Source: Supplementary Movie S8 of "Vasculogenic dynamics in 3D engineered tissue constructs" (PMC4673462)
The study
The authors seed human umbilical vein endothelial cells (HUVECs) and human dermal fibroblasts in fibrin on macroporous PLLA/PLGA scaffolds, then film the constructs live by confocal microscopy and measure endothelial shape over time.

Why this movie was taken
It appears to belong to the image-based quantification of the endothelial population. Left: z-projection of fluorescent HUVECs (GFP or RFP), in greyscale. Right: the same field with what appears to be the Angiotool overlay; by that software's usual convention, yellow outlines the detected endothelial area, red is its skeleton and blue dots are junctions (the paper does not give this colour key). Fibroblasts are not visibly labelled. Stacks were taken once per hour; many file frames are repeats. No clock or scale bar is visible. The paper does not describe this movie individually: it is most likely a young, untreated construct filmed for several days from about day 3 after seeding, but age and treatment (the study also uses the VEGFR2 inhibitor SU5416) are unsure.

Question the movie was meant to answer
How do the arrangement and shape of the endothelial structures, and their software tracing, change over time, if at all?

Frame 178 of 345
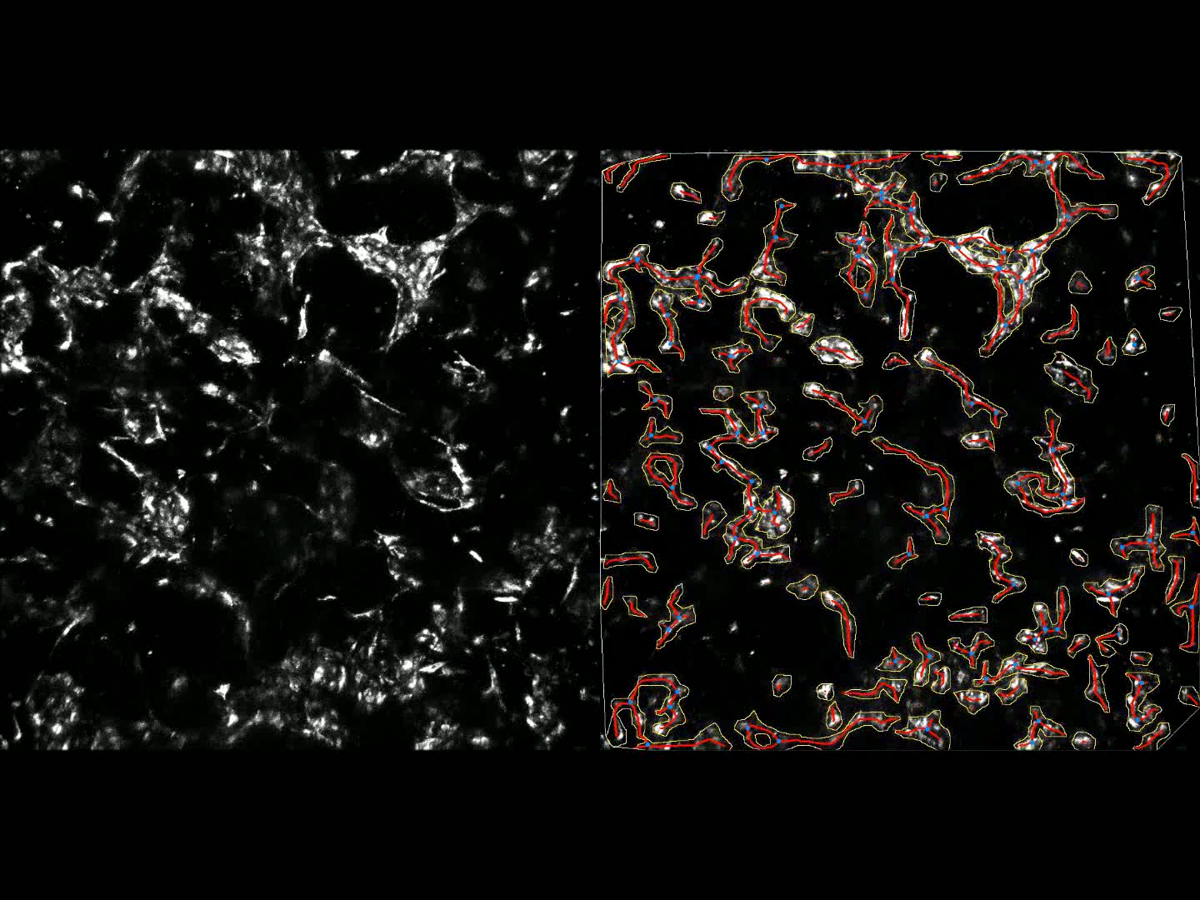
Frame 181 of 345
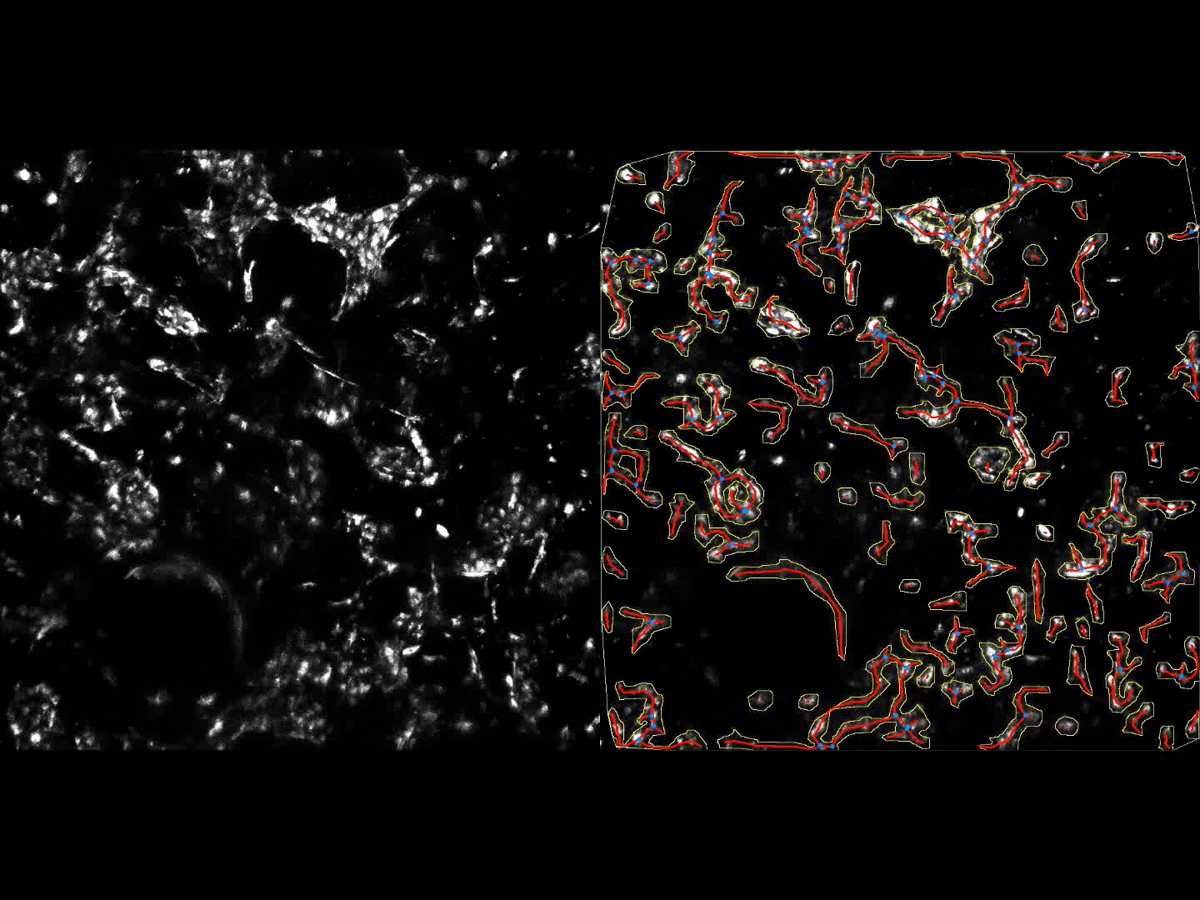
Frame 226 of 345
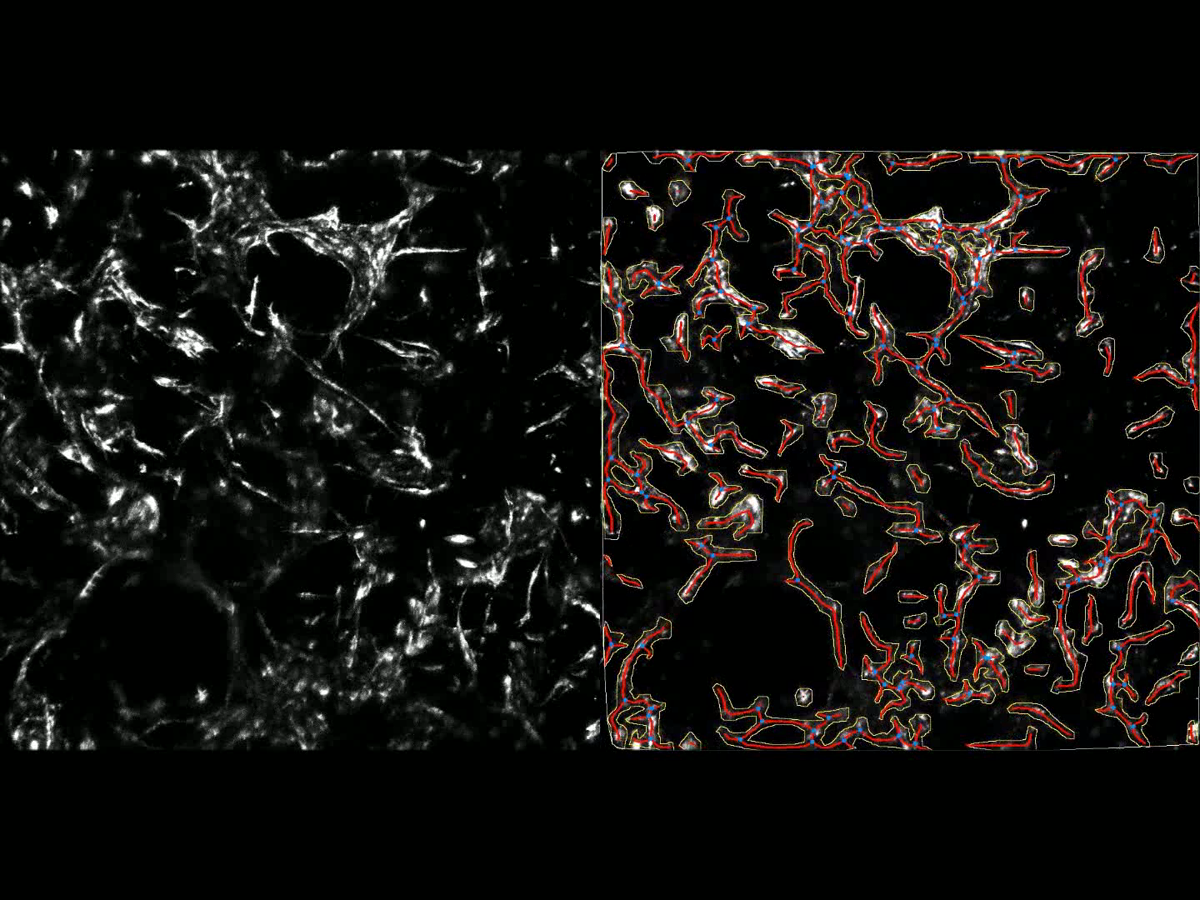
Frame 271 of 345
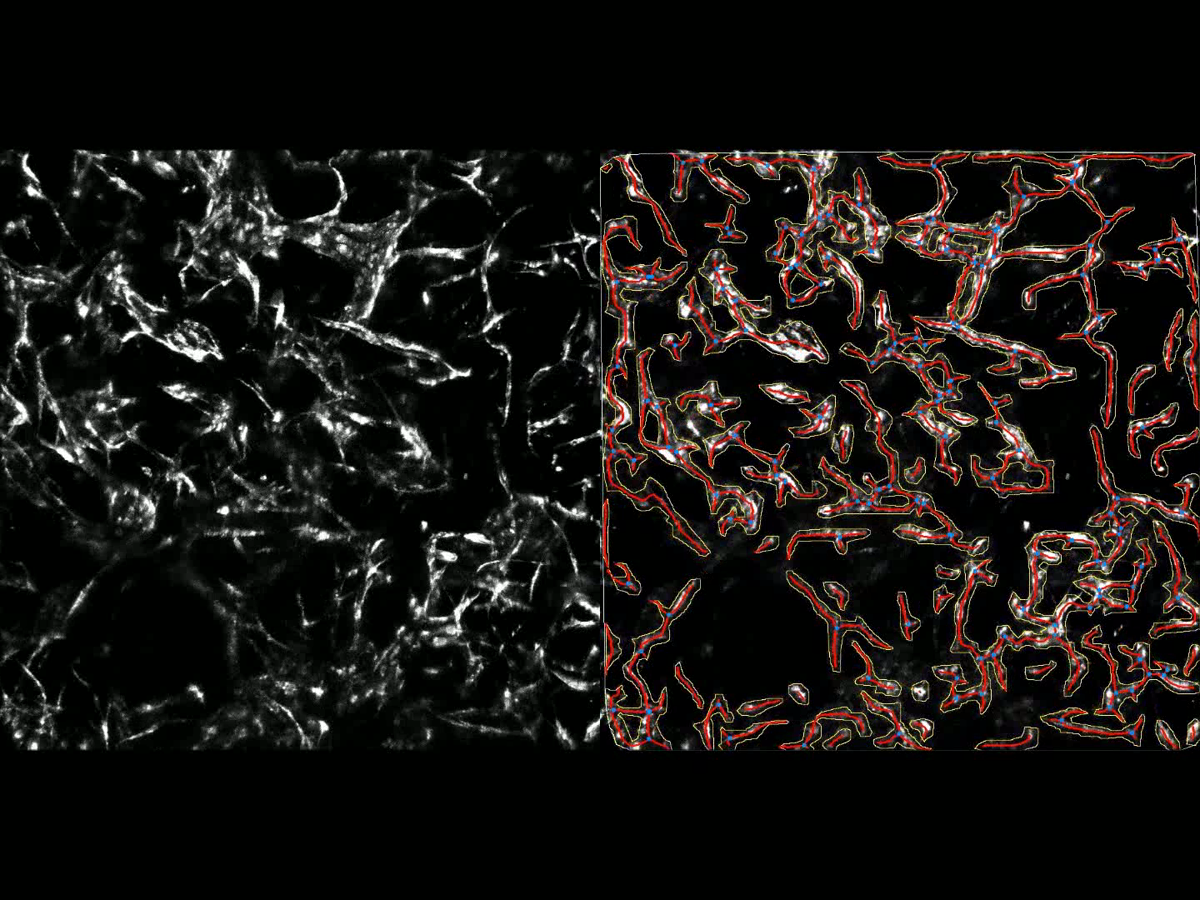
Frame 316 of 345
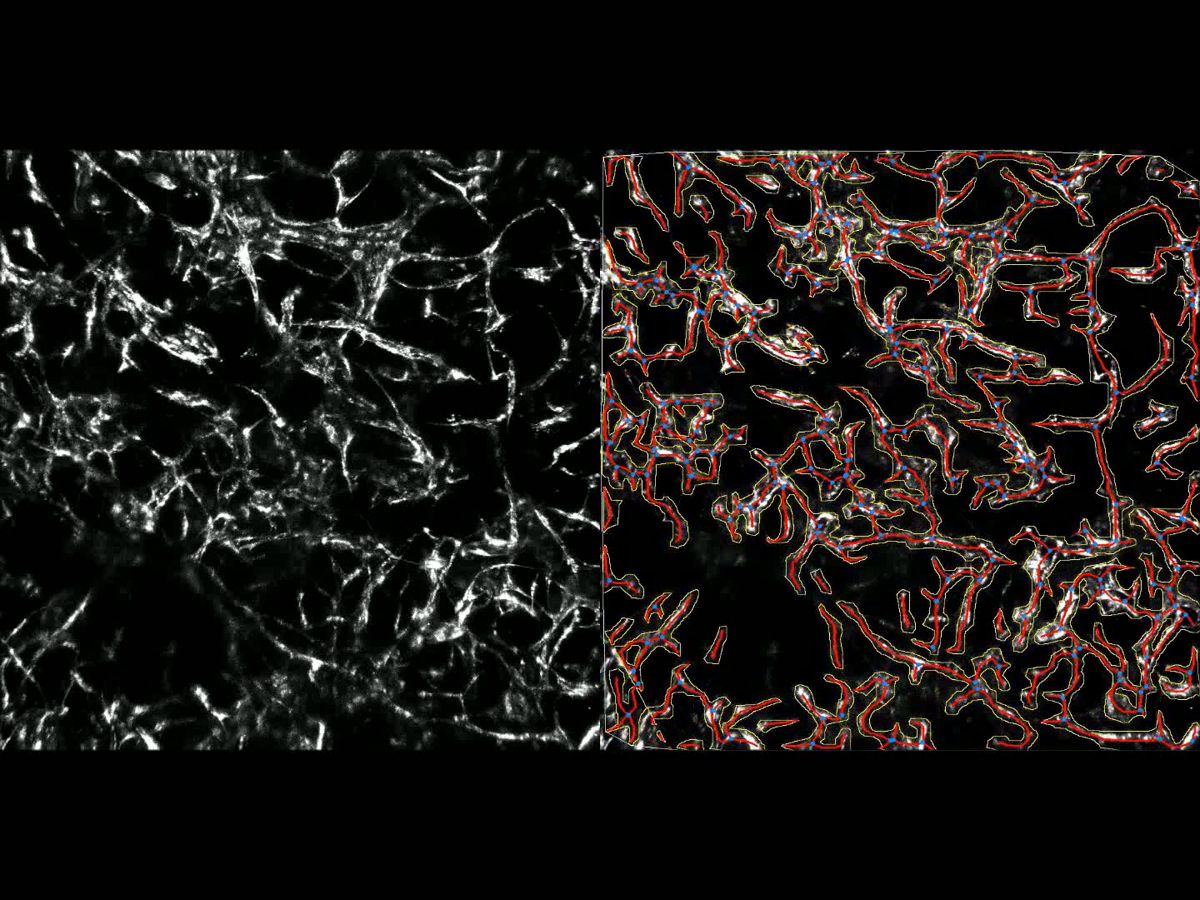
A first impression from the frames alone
Fragmenting endothelium rebounds into a plexus after a probable handling step, with a delay. Seen: the HUVEC structures thin out and fragment until about frame 178, and the tissue jumps in one step at frame 181. Islands become spindles and strands mainly from frames 205-226, and cross-linked cords follow. The response is therefore not immediate: the jump and the obvious elongation are several time points apart. Simple bleaching or steady cell death would not predict a rebound. Known: VEGF through VEGFR2 drives endothelial elongation and survival. Inferred: fresh medium or growth factor may have rescued a depleted culture through a slow step such as transcription, migration or matrix work. A change in focus or mechanical load at the jump is the main rival explanation. My earlier comparison with the paired movie, where the inhibitor-labelled construct does not rebound, supports this but rests on one construct each.

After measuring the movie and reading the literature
Vessel regrowth starts before the medium change
In one filmed tissue, human vessel-lining cells thin into clusters for two days and then sprout into a network; a few sprouts appear hours before the scheduled medium change, and a second tissue sprouts without waiting for one, so the shift looks like the normal clustering-then-sprouting programme that the source paper already reports.

What could not be tested comes first: no unhandled, sham-handled or staggered-medium construct was filmed, so the cause of the turn is inferred.

In this one construct the endothelium does what the first reader saw. It thins into islands, the view jumps at frame 181, and the islands become spindles and then a plexus. The file holds 92 hourly points and the jump is point 48. Area falls from 13.3% to about 8.6% and returns to 13.4%; skeleton falls from 18.8 to 11.7 and rises to 21.2. In the tracked field at fixed thresholds the rebound persists for about 40 h, so it is not a focus effect.

Two details change. Fragmentation is mostly over by 24 h. The jump moves the field by about 27 by 51 pixels and changes the slab (r 0.47), lowering area and length by a step. Part of the apparent delay comes from that: area and length break at h54, aspect ratio and complexity at h49-50, coherence at h45.

The handling step was inferred correctly: Methods describe a medium change after 48 h and redefined stacks. Rescue by that medium is not supported. One sprout followed by eye starts about 9 h earlier and lengthens until frame 178. Automated tracks grow in 4 of 14 cases at h36-47, against 1 of 15 at h12-35 and 9 of 25 at h49-60; the tracker missed the sprout seen by eye, so these counts are weak. The one independent untreated construct, S2, sprouts by 13-21 h and its skeleton growth does not accelerate after 48 h. Medium added before filming did not make S8 sprout in its first day.

Evidence the other way: elongation across the S8 population rises most in the 12 h after the change, and whole-field coherence shows little before it. S2 may be a day older, because its clock and Figure 1C disagree. An accelerating effect of fresh medium is therefore not excluded.

The single young inhibitor construct on film does not rebound, and Figure 5 plots the same for group curves. That shows VEGFR2 is needed, not that the medium was the trigger.

The ordinary reading is that clusters form while fibroblasts fill the scaffold (S1) and then sprout. The source paper states and plots this and draws it as clusters on day 3, sprouting on day 5 and network on day 7. A later paper with the same scaffold and cells also sees clusters first. What is left is a caution: in Figure 5 the turn and the medium change lie together, and the text read does not mention it.

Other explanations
Fresh medium or growth factor as main cause: about 18%. For: timing and the steepest elongation in the 12 h after. Against: pre-jump sprouts, S2, and no sprouting for many hours after the medium given at time 0. Untested directly.

Mechanical load or flow from handling: about 7%. For: large shift and 2 h of drift. Against: pre-jump sprouts; S2; no rebound in the S7 inhibitor half, whose handling was probably similar (inferred) but which also had drug.

Slab or focus shift alone: about 5%. It explains the step at frame 181 and part of the apparent lag. Against: growth continues for about 40 h in the same tracked field.

Bleaching or steady cell death: cannot give a rebound. Bleaching may add to early dimming (mean 33 to 22), but Methods describe contrast normalisation, so brightness is not cell number.

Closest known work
Nearest: PMC4673462 (source, opened): same construct, same fall and rise, same VEGFR2 dependence. Left over: only the unremarked closeness of the turn to the medium change.

PMC4709933 (passages opened): same scaffold and HUVEC:HNDF pair; clusters at day 4, full networks only at day 14. Same order, slower pace; no hourly record around a medium change in the passages read.

PMC9025250 (passages opened): HUVEC-fibroblast co-culture; omitting VEGF or blocking VEGFR2 leaves clusters. Same dependence, no timed rebound.

PMC2688382 (passages opened): EC-smooth muscle co-culture; mural VEGF needed and EGM-2 does not rescue its loss. Different mural cell.

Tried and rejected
Focus shift as the whole story: rejected by re-measuring the tracked common field.
A fixed delay after handling: rejected as general, since shape measures break at h45-50 and area and skeleton at h54 on a baseline lowered by the step.
S7 as a replicate: rejected, its right half is the same construct.
Coherence in the inhibitor half: not used; it rises there while area and length fall and green haze and a label appear.
Population-wide sprouting before the jump: not claimed. Thin-segment length (149±63 px in h40-47 against 102±55 in h20-31 and 53 in h32-39; 78 in h48-51) is noisy, and ridge tracks give 4 of 14 growing and fail to list the sprout seen by eye.
S2 frames from about 361 are a second zoomed clip and were left out of slopes.

